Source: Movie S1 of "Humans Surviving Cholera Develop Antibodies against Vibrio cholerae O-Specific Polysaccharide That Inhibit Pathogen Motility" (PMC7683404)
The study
The authors take plasma, purified antibody fractions and monoclonal antibodies from people recovering from cholera in Bangladesh, mix them with V. cholerae, and use high-speed video microscopy to test whether the antibodies affect bacterial swimming. V. cholerae has a single polar flagellum sheathed in lipopolysaccharide.

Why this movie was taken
It is the no-antibody control for companion movies made with monoclonal antibodies against flagellin A or O-specific polysaccharide. V. cholerae O1 classical Ogawa strain O395 (OD600 of 0.1) was incubated for 5 min with phosphate-buffered saline and filmed on a glass slide. There is one panel, unlabelled and without fluorescent markers; the methods describe dark-field imaging with a 40× objective, bacteria bright on black (a related figure legend says phase contrast). Each exposure is 400 ms, so a cell that moves during it is recorded as a line and one that stays put as a dot; the authors count these as motile and nonmotile. About 100 frames were recorded and the clip is looped, so the sequence repeats. No clock or scale bar is shown.

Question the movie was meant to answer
How do individual bacteria behave, and how many move, when no antibody is present?

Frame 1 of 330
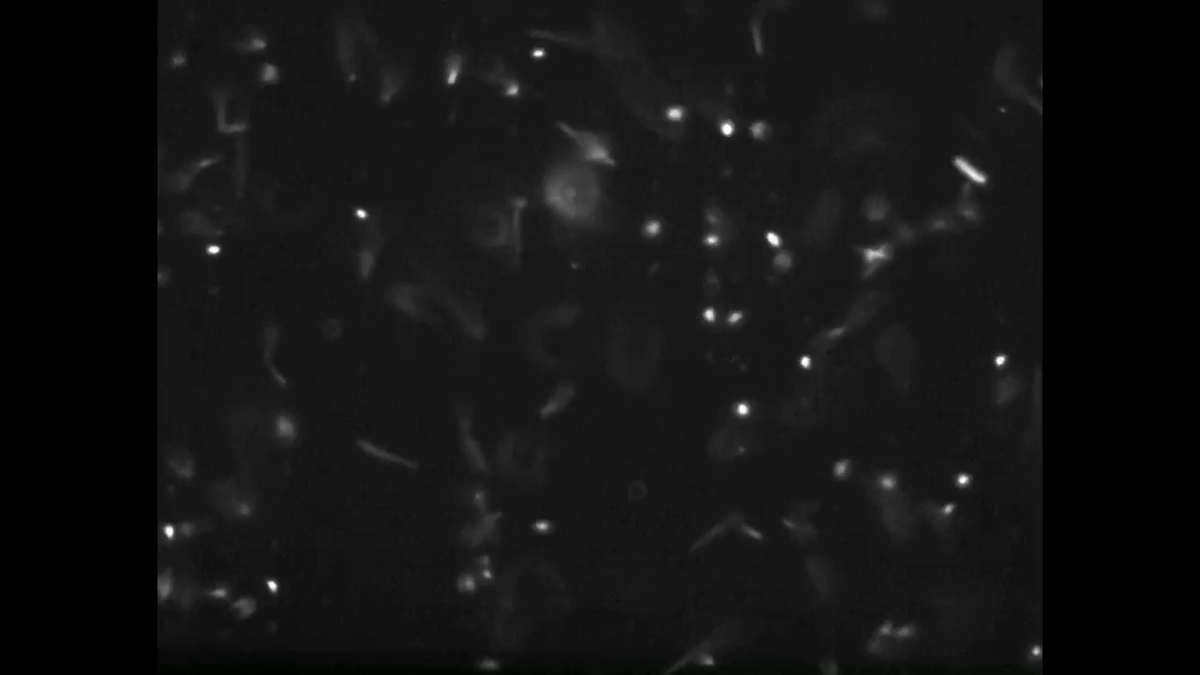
Each Vibrio cholerae cell is a short rod driven by one flagellum at its pole. In this species, sodium ions flowing into the cell through the motor turn the flagellum. Reversing the motor makes the cell back up, and when it switches forward again the flagellum's base is thought to buckle and flick the cell onto a new heading; tracking of this strain's close relative O395-NT found just such run-reverse-flick swimming, with flicks near a right angle [PMC8478464]. Because the filament is flagellin inside a sheath carrying the same O-antigen as the cell body, antibodies to the O-antigen could bind body and sheath, tethering cells together or hindering rotation. The companion movies test this; here, with buffer only, the cells show their baseline.

The population is mixed but clearly swimming. Many cells travelled several body lengths within the 400 ms exposure and drew lines, some gently curved. A few tracks bend sharply into a V or an L, as expected if a cell changed heading mid-exposure, although two crossing paths could look the same. Other cells are compact dots that stayed put, either stuck to the glass or suspended without a working flagellum; a cell swimming along the optical axis could also pass for one. Faint, broad smears are probably cells swimming above or below focus. Most cells are separate, with no large clumps, but one frame cannot show whether the dots remain still.

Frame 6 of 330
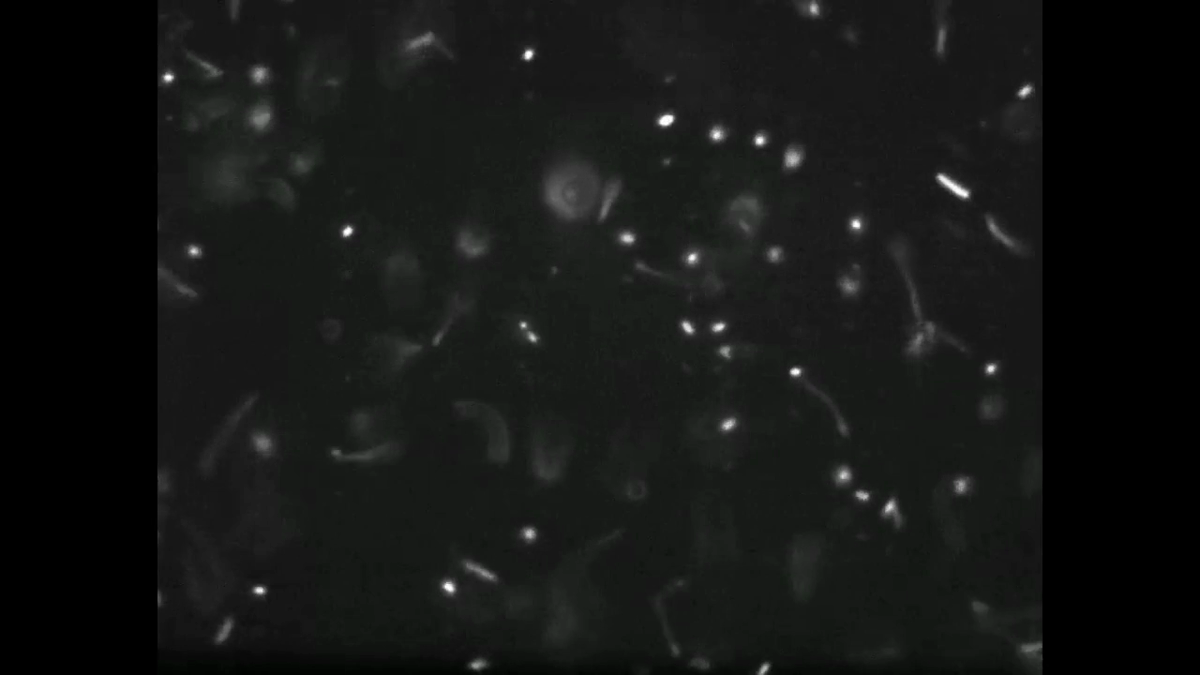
The swimmers keep driving themselves through the buffer, while the nonmotile cells are carried passively. Nearly all tracks are replaced by new ones at every exposure, so most swimmers do not linger, and I see no obvious decline in swimming; a short tapered streak beside the large ring is an exception, lasting through the latest exposures. Several fresh tracks have corners near a right angle, one a clear L beside the bright rod. Recurring corners make chance crossings a less complete explanation and fit motor reversal followed by a flick, though the flagellum itself is not resolved.

Most of the compact dots persist and shift together by about a body length or two, while the fixed rings stay put. Each dot also jitters on its own as it drifts, so most are suspended cells in a slow flow rather than cells stuck to the glass, probably with idle or missing flagella. Small changes in their outline fit Brownian rotation. The bright rod drifts with them at constant length, about three times that of a typical dot, so it is probably an elongated or undivided cell, not a swimming track. No large clumps formed.

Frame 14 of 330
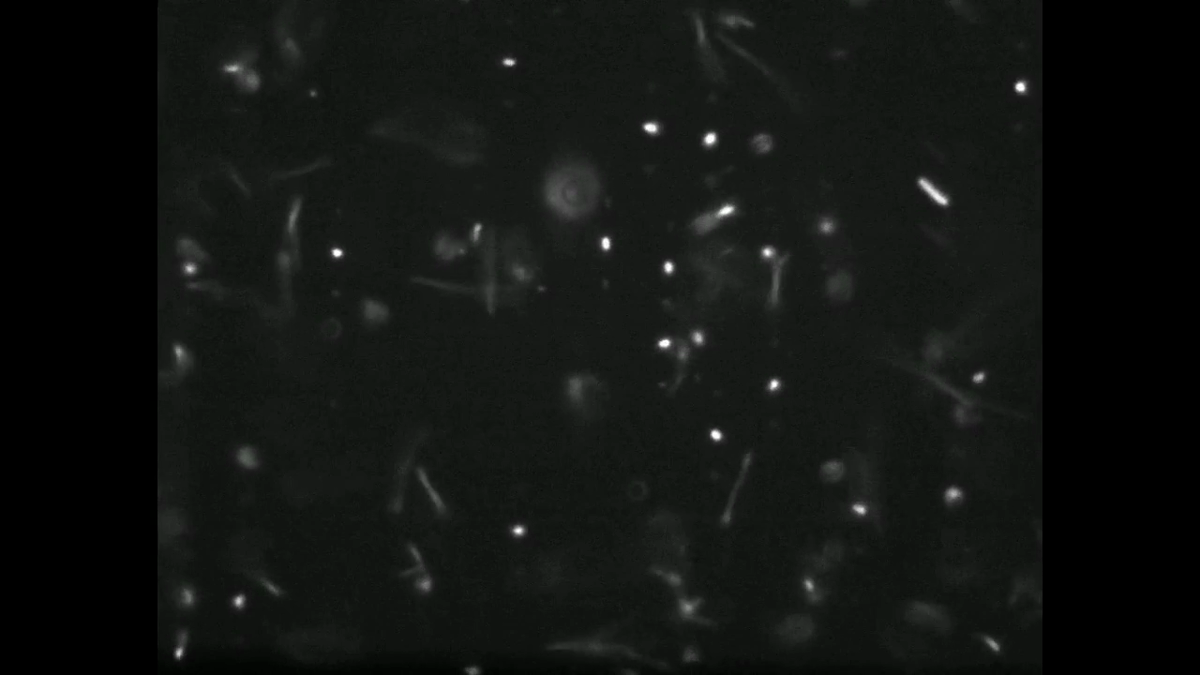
The nonmotile cells also move in depth, carried rather than propelled. One began as a broad, defocused ring, sharpened into a bright rod within a few exposures and then stayed near its place in the group, while another faded from a sharp dot into a ring. Settling, diffusion or a slight focus change could each do this. So some diffuse rings are cells, although the three fixed ones still look like debris. Several drifting rods changed orientation between exposures, one from nearly upright to nearly flat, which supports free Brownian tumbling rather than attachment to glass.

Most swimmers keep replacing their tracks with no evident slowdown. Two short, tapered streaks, one beside the large ring and one to its right, instead lasted several exposures while creeping in opposite directions, so these are probably tilted cells that drift or swim weakly. Among the fresh tracks some are straight, some sharply angled, and one defocused path wound both ways, so it was not a simple circle. Several tracks pass close to drifting cells, and those cells keep their positions in the group afterward. I see no pairs lasting because of contact and no clumps growing, as expected when nothing crosslinks their surfaces.

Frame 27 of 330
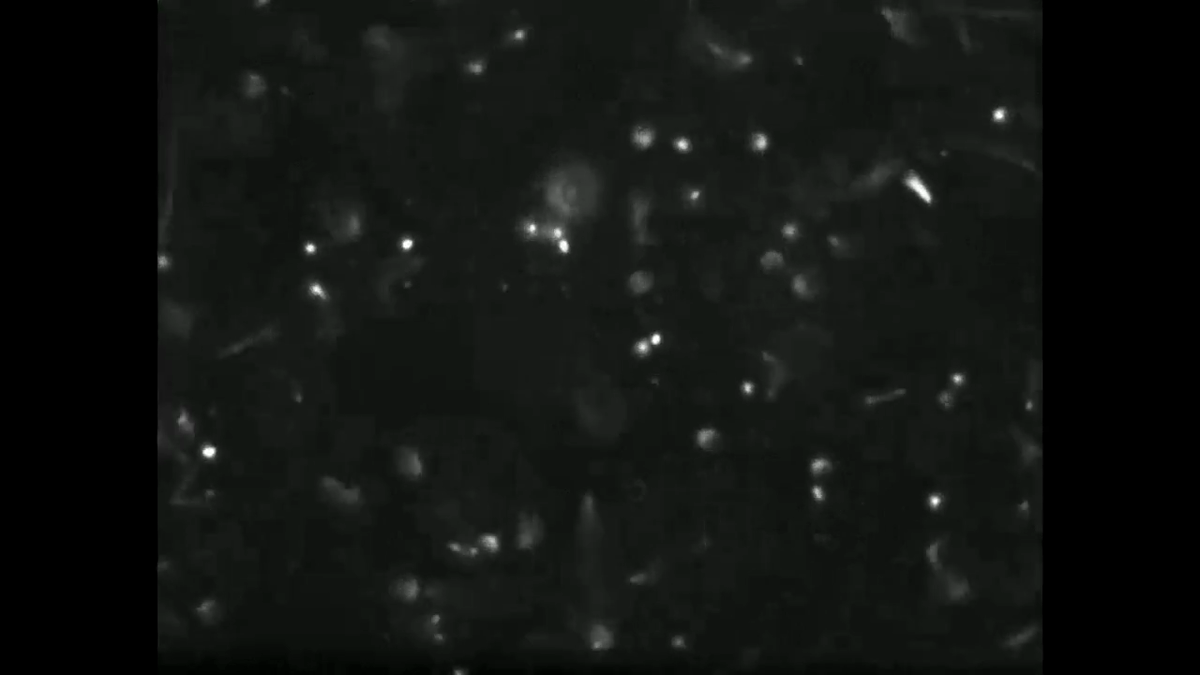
The nonmotile cells are still passengers, and both shared flow and their own wandering now show. Their common drift turned late in this stretch to run toward the top of the field, and the bright rod turned with them, as suspended cells would when the flow changes. They also spread relative to one another: some barely moved while others travelled several body lengths, as expected if Brownian motion and different flow speeds at different depths add to the overall drift. Some sharp cells blurred into rings while close neighbours stayed sharp, and one ring became a compact dot. This favours individual movement in depth over a focus shift alone.

Two cells near the centre gradually drew together and now almost touch, and three gathered beside the large ring over the last few exposures. Without antibody, chance encounters or overlap at different depths are the likeliest explanation; only lasting joint movement would show adhesion.

Swimming continued, with curved and angled tracks, but the last exposures contain fewer long, distinct ones. Cells leaving focus, shorter runs or slower swimming could explain that, and compression may hide faint tracks, so I would not yet call it a loss of motility.

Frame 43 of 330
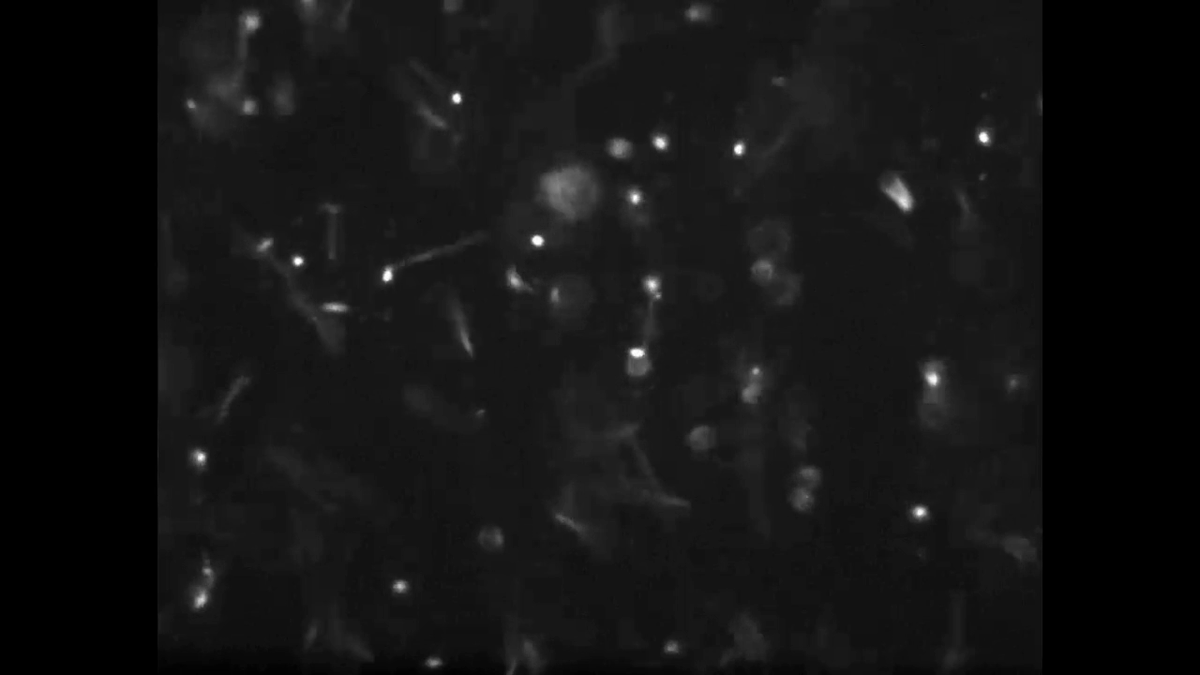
The population is still swimming vigorously, so the earlier scarcity of long tracks was a passing fluctuation in how many swimmers were in focus, not a loss of motility. Long, distinct lines returned within a few exposures, some straight and some bent. Cells probably enter and leave the thin focal layer in uneven numbers.

The three cells beside the large ring separated, leaving one drifting nearby, so their gathering was transient. The central pair stayed close but its spacing and orientation varied; now one member is sharp and the other blurred, which favours overlap at different depths, although a loose attachment is not excluded.

One swimming track ends at a bright dot near the left group. That dot is a nonmotile cell already drifting there, so a passing swimmer is likelier than a tethered cell, though a brief burst of swimming is possible. The bright rod stays sharp at one end but has blurred at the other, so this long cell has probably tilted through the focal plane. Several right-hand cells blurred while other drifters stayed sharp or sharpened, again indicating individual movement in depth, and the shared drift has turned back toward the bottom of the field.

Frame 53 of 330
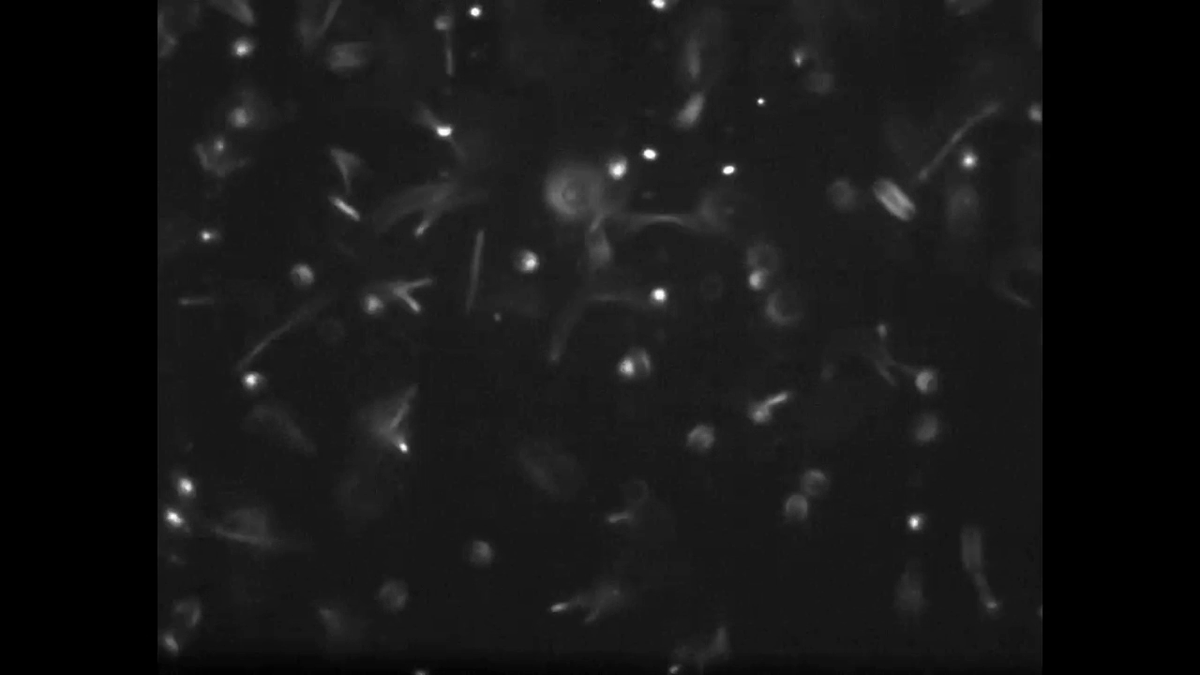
Swimming persists, and several cells probably changed heading more than once within an exposure. Tracks were sparse at first, then became numerous, though the current frame is also cleaner, so faint paths are easier to see. Some are three-armed, including a sharp fork within the left group. A cell that runs forward, backs up along nearly the same path and then flicks would draw this shape; in tracked V. cholerae, forward runs average about 0.6 s and backward runs about 0.17 s [PMC8478464], so a backward run and its flick fit inside one exposure. Crossing swimmers remain possible.

The dot at the end of the long track kept drifting without drawing another, so a passing swimmer now looks likelier than a burst from that cell. By contrast, a dot below the large ring vanished within a few exposures, so not every dot is nonmotile.

The bright rod is now blurred along its whole length into parallel lines while drifting slowly, as a long cell would if it levelled out away from focus. The central pair stayed together while the sharper cell shifted from above its partner to beside it. Loose attachment gains some support, but no larger clump formed.

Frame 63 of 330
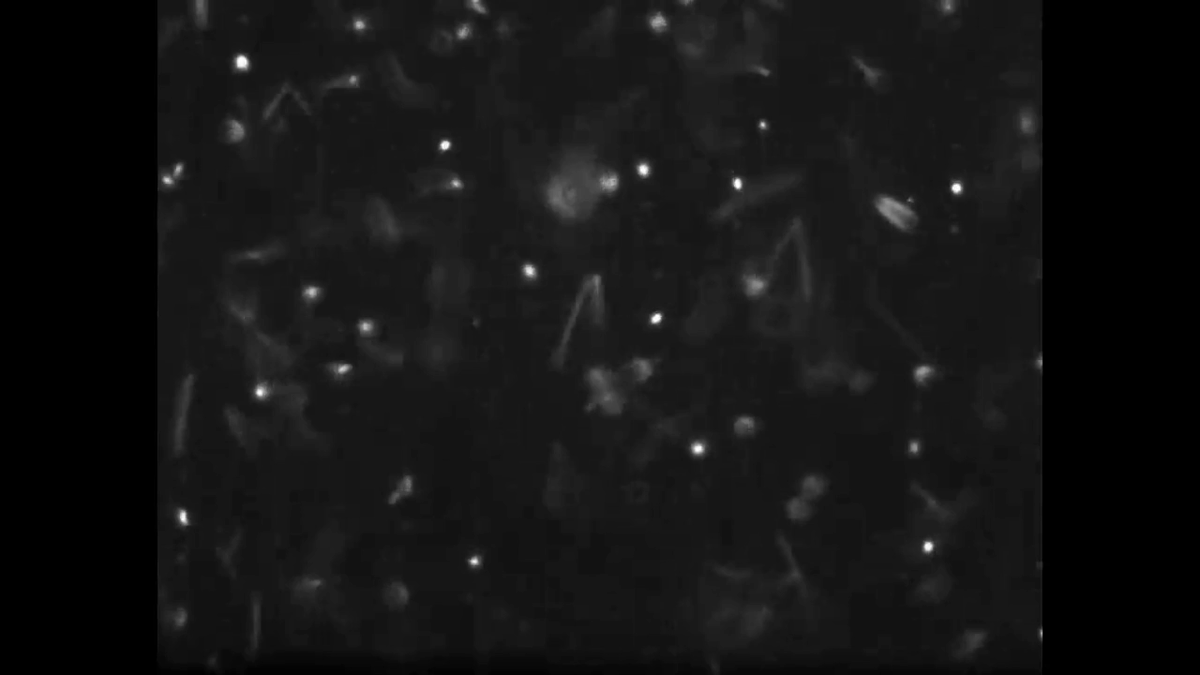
Swimming cells are still reorienting often, and the track shapes now strengthen the case for motor reversal. One path partway through the interval was a connected zigzag with several corners, harder to explain by chance crossings than a single V. Three separate tracks now fold into narrow Vs. A cell that backs up and then veers only partly off its path would draw these, as would a flick larger than a right angle; the arms do not show travel direction, so I cannot tell which. Track numbers rise and fall without lasting decline.

The nonmotile cells keep drifting together at slightly different rates. Two blurred cells sharpened into dots, while the one beside the large ring blurred, so each still moves independently in depth.

The central pair has visibly moved apart, which weakens my earlier support for attachment. A blurred pair to its lower right kept its spacing, but two cells drifting side by side could do that. No growing clump is evident.

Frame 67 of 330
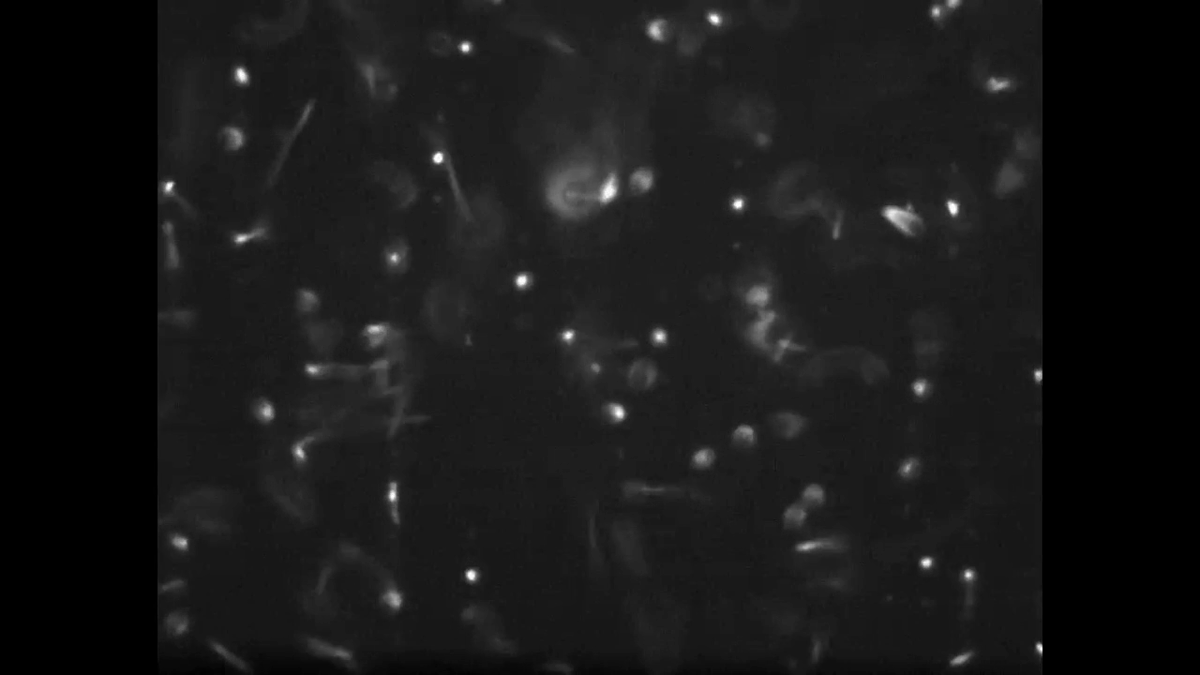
The swimmers continue to cover several body lengths per exposure and reorient often, with no sign of losing drive. Straight tracks, narrow Vs and broad arcs keep replacing one another, and the left group now contains a step-like tangle of short arms, probably from several cells reversing or crossing there. Some tracks end in bright dots. A cell that slows or pauses would brighten the end of its path, but the dot on the lower-left arc was already drifting there, so that swimmer probably just passed.

The nonmotile cell beside the large ring sharpened and then turned into an oblique rod as its neighbour blurred, so each still tumbles and changes depth independently. A short line now joins it to the ring in two successive exposures, longer than a free swimmer should linger; a briefly trapped cell is possible, but I cannot tell.

The lower-right pair remains close, though its spacing varied, and the central pair remains apart. No clump is growing.

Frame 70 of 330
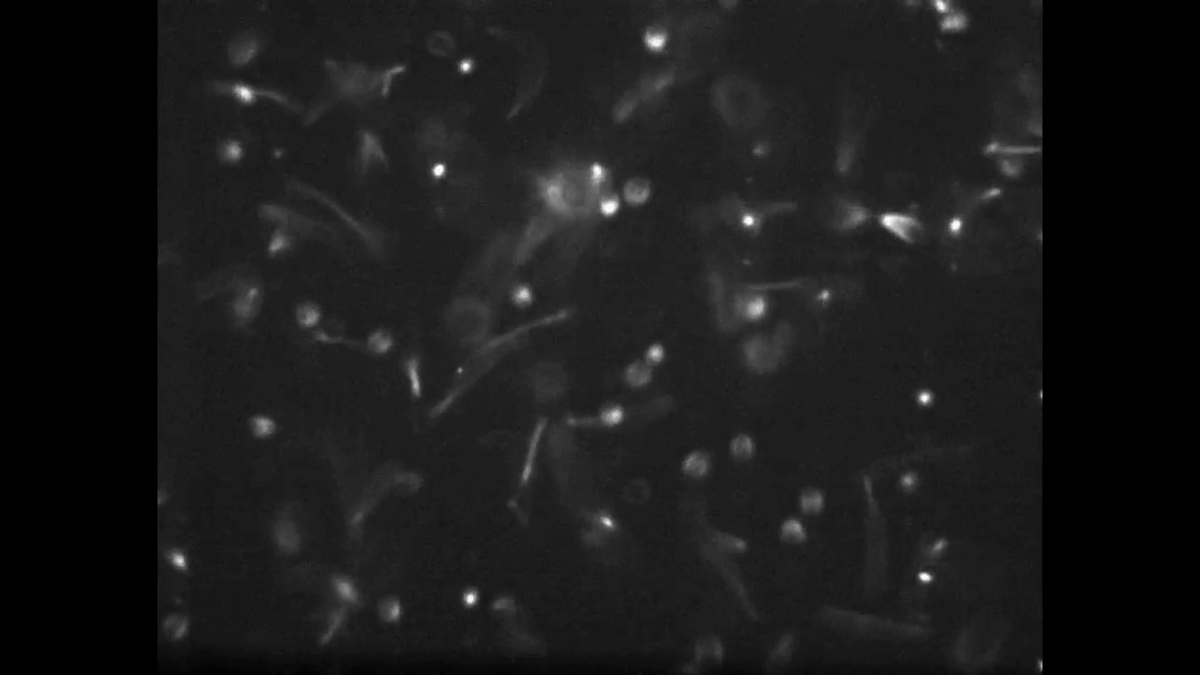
The swimmers are still covering long distances and changing heading, so buffer alone is not stopping them over this stretch. The tangle in the left group was gone by the next exposure, which fits several free cells passing through. Just below it, a tiny zigzag appeared in a single exposure, probably one cell reversing repeatedly within a few body lengths, while another swimmer has now drawn a long, smooth arc without a sharp turn.

The line joining the cell to the large ring also vanished immediately, so my suggestion of a trapped cell loses support. In the last two exposures, however, short lines recur beside one central drifter and between two blurred cells on the left. Successive swimmers could explain both, though brief confinement remains possible.

The lower-right pair is separating, which argues against firm attachment. The central pair is still about four body lengths apart, and its blurred member now has a different neighbour: a sharp cell has drifted up beside it from above, probably at a different depth. Cells that meet, part and meet others are passing one another, not bonding. No clump is growing.

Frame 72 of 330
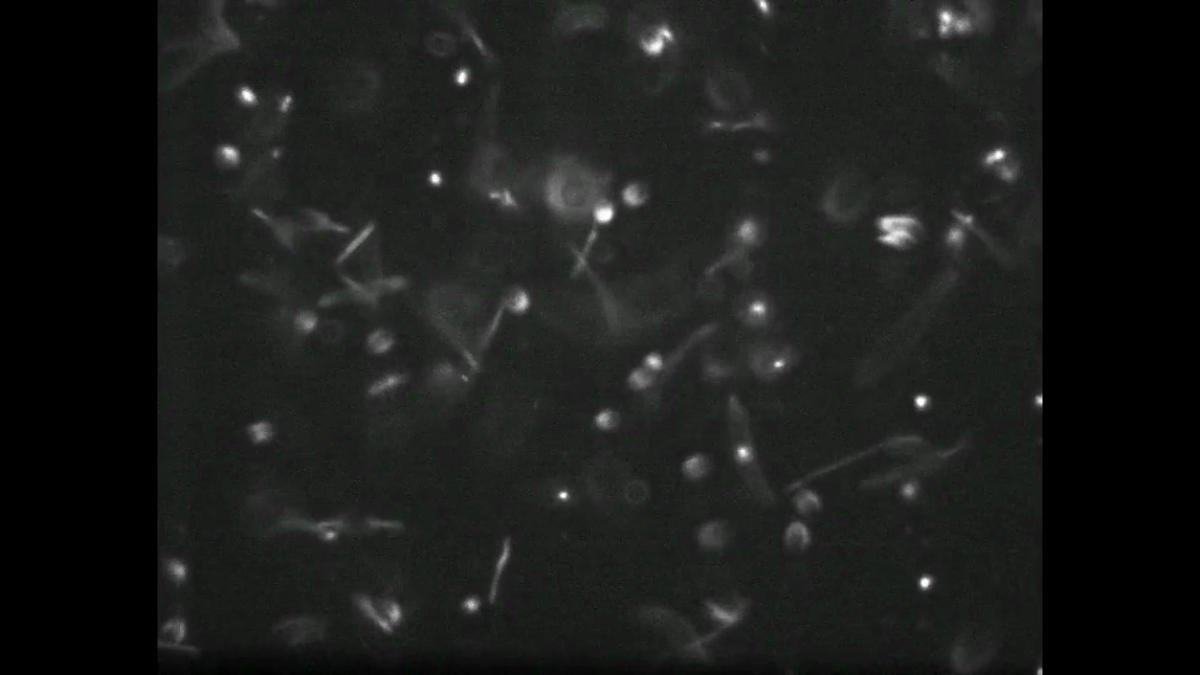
The swimmers keep running and turning at the same pace, and free swimming explains the recent short lines better than confinement does. The lines beside the central drifter and between the two blurred left-hand cells are gone, so that suggestion loses support. A bright dot on the upper edge of the large ring also vanished within one exposure, so it was probably a swimmer seen briefly rather than a nonmotile cell. New tracks include a tiny zigzag left of the ring and a wide V, but an X just below the ring looks like two paths crossing, a reminder that not every corner is a flick.

The bright rod, still out of focus, is brighter at one end and drifts slowly, so it is probably tilted the other way from before. It looks like stacked bands only in the current exposure, after a short track appeared beside it in the one before, so a swimmer overlapping the blurred long cell is the likeliest cause. The close pair now at the centre is a new pairing: a cell that drifted in from above lies beside one member of the old pair, whose former partner remains apart. No other cells have joined them.

